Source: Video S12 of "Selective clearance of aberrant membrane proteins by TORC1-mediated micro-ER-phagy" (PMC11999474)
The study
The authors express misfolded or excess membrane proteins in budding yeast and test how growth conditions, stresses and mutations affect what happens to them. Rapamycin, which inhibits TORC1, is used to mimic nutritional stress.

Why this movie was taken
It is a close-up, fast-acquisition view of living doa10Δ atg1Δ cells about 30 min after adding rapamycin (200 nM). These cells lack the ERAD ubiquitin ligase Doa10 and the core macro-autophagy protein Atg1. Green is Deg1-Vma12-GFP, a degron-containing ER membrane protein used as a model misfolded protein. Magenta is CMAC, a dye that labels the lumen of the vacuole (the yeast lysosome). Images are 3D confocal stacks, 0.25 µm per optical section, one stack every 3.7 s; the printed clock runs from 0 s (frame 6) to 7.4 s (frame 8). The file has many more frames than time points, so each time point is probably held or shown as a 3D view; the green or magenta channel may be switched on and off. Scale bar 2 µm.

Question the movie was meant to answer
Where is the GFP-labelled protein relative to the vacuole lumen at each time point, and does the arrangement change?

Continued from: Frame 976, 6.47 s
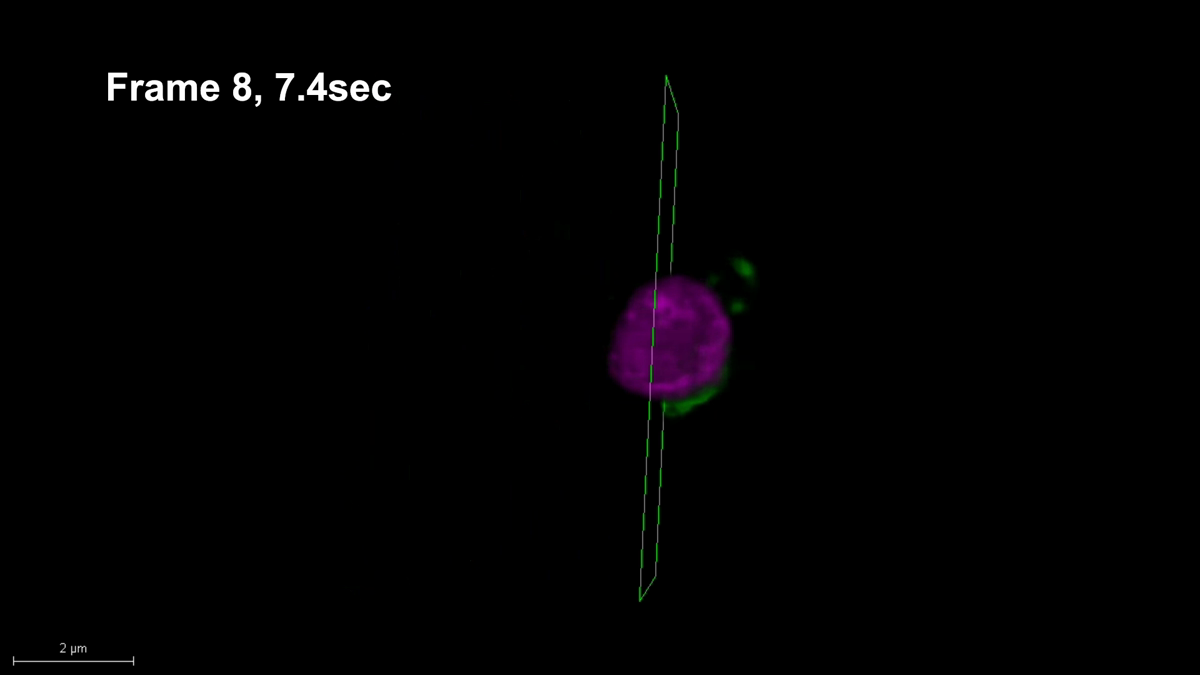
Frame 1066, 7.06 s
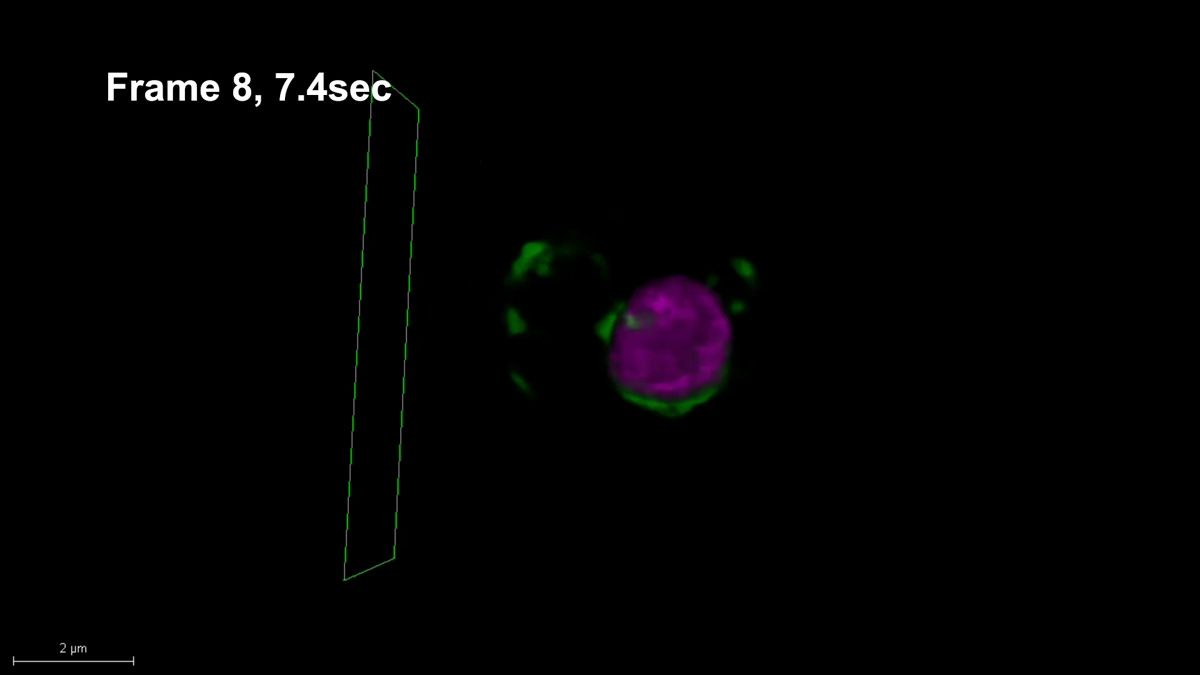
The cell is still in its 7.4 s state: the cutting plane finishes removing Deg1-Vma12-GFP and then withdraws, and the ER returns in the same places, so no degradation or new uptake occurs.

The compact body reappears inside the CMAC outline at the level of the juxtavacuolar strip, its faint tail still directed inward. From this angle the strip covers only about 0.6 µm of the flattened shoulder. Below it, the vacuole bulges outward for some 0.8–0.9 µm without visible GFP before the ER layer underneath begins. A thin layer joined the two from the first angle, so that stretch has probably turned behind the vacuole, and the body still lies beside an extended ER cup.

Across the three stacks, ER at the vacuole's edge gave way to a tapering projection, then a compact body, within 7.4 s. That sequence fits microautophagic uptake independent of Atg1, but ER rearranging over the near surface, or a shift in sampled depth, could produce the same order. Membrane closure, release into the lumen and breakdown are not shown.

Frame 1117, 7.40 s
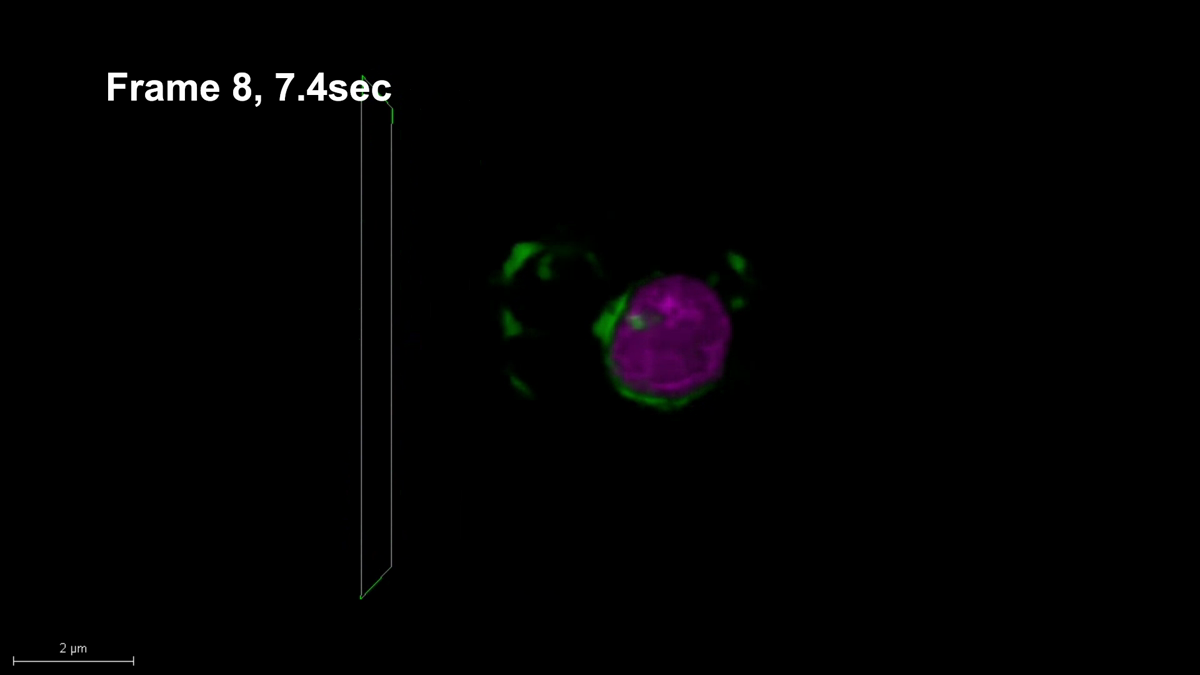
The cell is still in its 7.4 s state, and the stack is turning back toward its first angle, so Deg1-Vma12-GFP has not moved between membranes or been degraded.

As the view turns, a thin ER layer emerges around the vacuole's lower nucleus-facing bulge and joins the broad juxtavacuolar strip to the layer underneath. This confirms that the stretch without GFP at the last angle was ER hidden behind the vacuole, and that the compact body lies beside an extensive ER cup.

The body shifts slightly less than 0.1 µm inward while the cortical ER shifts the opposite way, reversing the earlier parallax. This again places it in the vacuole's near half, still overlapping CMAC with its tail directed inward. A shallow microautophagic pocket remains the favoured reading, but ER on the near surface is not excluded, and nothing shows whether a neck has closed.

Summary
Deg1-Vma12-GFP sits in the ER membrane. Without Doa10 its proteasomal degradation should be impaired, and without Atg1 macro-autophagy cannot carry ER to the vacuole. About 30 min into rapamycin, a remaining candidate route is microautophagy, in which the vacuole folds its own membrane around ER. In other yeast work, vacuolar uptake of ER whorls under ER stress does not need the core autophagy machinery (PMC4163648).

The movie contains only three states of the cell; the other changes come from cutting and turning each stack. At 0 s, GFP marks a probable nuclear envelope, cortical ER and an ER strip pressed along the nucleus-facing side and underside of a CMAC-filled vacuole about 2.1 by 1.8 µm. By 3.7 s, a tapering projection about 0.7 µm long runs from beside the strip into the CMAC outline. By 7.4 s, a compact body about 0.3 µm across with a faint inward tail, nearly 0.6 µm in all, lies about 0.25 µm further up the vacuole's shoulder, while ER still cups the vacuole. This order fits Atg1-independent microautophagic uptake, but no membrane closure, release or breakdown is seen. Nuclear-envelope and cortical GFP also drop at 3.7 s, and cortical GFP partly recovers by 7.4 s, so sampled depth or display probably changed too.

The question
The movie answers this partly. The arrangement clearly changes. At 0 s, GFP is visible only around the lumen (0.00 and 1.23 s of the movie). At clock 3.7 s, it projects across the vacuole's edge (2.49–3.96 s). At clock 7.4 s, a compact body overlaps CMAC just inside that edge (4.97–7.40 s).

Whether this GFP is truly within the lumen is less clear. On turning, it shifts about 0.08 µm, less than the 0.12–0.14 µm shift of the CMAC texture, which modestly favours a shallow pocket over ER on the near surface. However, CMAC was never cut, dye fills both sites once GFP is removed, and blending with CMAC does not by itself separate inside from on top.

The paper's companion series of 12 stacks of this cell includes these three. In it, a GFP spot about 0.4 µm across already overlaps the vacuole's nucleus-facing edge one stack before 0 s. Later, GFP covers much more of the vacuole's outline as the nuclear ring disappears. The change is therefore part of a longer shift of displayed GFP from nuclear envelope to vacuole, through either ER redistribution or a drift in depth, and need not be a single fold forming and closing in 7.4 s.

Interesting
1. The vacuole's flattest nucleus-facing stretch lies where the ER strip lies in all three stacks. At 0 s it is the middle of the flank; by 3.7 s the strip's broad part and the flattening are both on the upper shoulder, where the outline is about 0.15 µm further in. ER contact might help bend the vacuolar membrane, or the nucleus might press on it. The shape change is fairly clear, its cause uncertain. Imaging a vacuolar membrane marker, with and without ESCRT function, could test this, since ESCRT is required for microautophagy of a vacuolar membrane protein after TORC1 inactivation (PMC7542719).

2. The ER cup adjoins the probable nuclear envelope at 0 s, but the arc stops about 0.4–0.5 µm short of it at 7.4 s. The cargo could come from nuclear envelope, a nucleus–vacuole junction or other perinuclear ER. Piecemeal microautophagy at these junctions depends on the core autophagy machinery (PMC7352367), which makes its completion unlikely without Atg1. I have low confidence, because dim membrane may not be displayed. Nvj1 and nuclear-pore markers, plus *nvj1Δ* cells, would help distinguish these.

3. The projection becomes a compact body with a tail within one 3.7 s interval. This could be a fold narrowing at its neck or a tubule sliding along the vacuole. The body stays separated from the strip by a rim with little GFP from both angles, but a thin neck would be invisible. Faster imaging with a vacuolar membrane marker, photobleaching of the adjoining ER and correlative electron tomography could show whether the body is detached and enclosed.

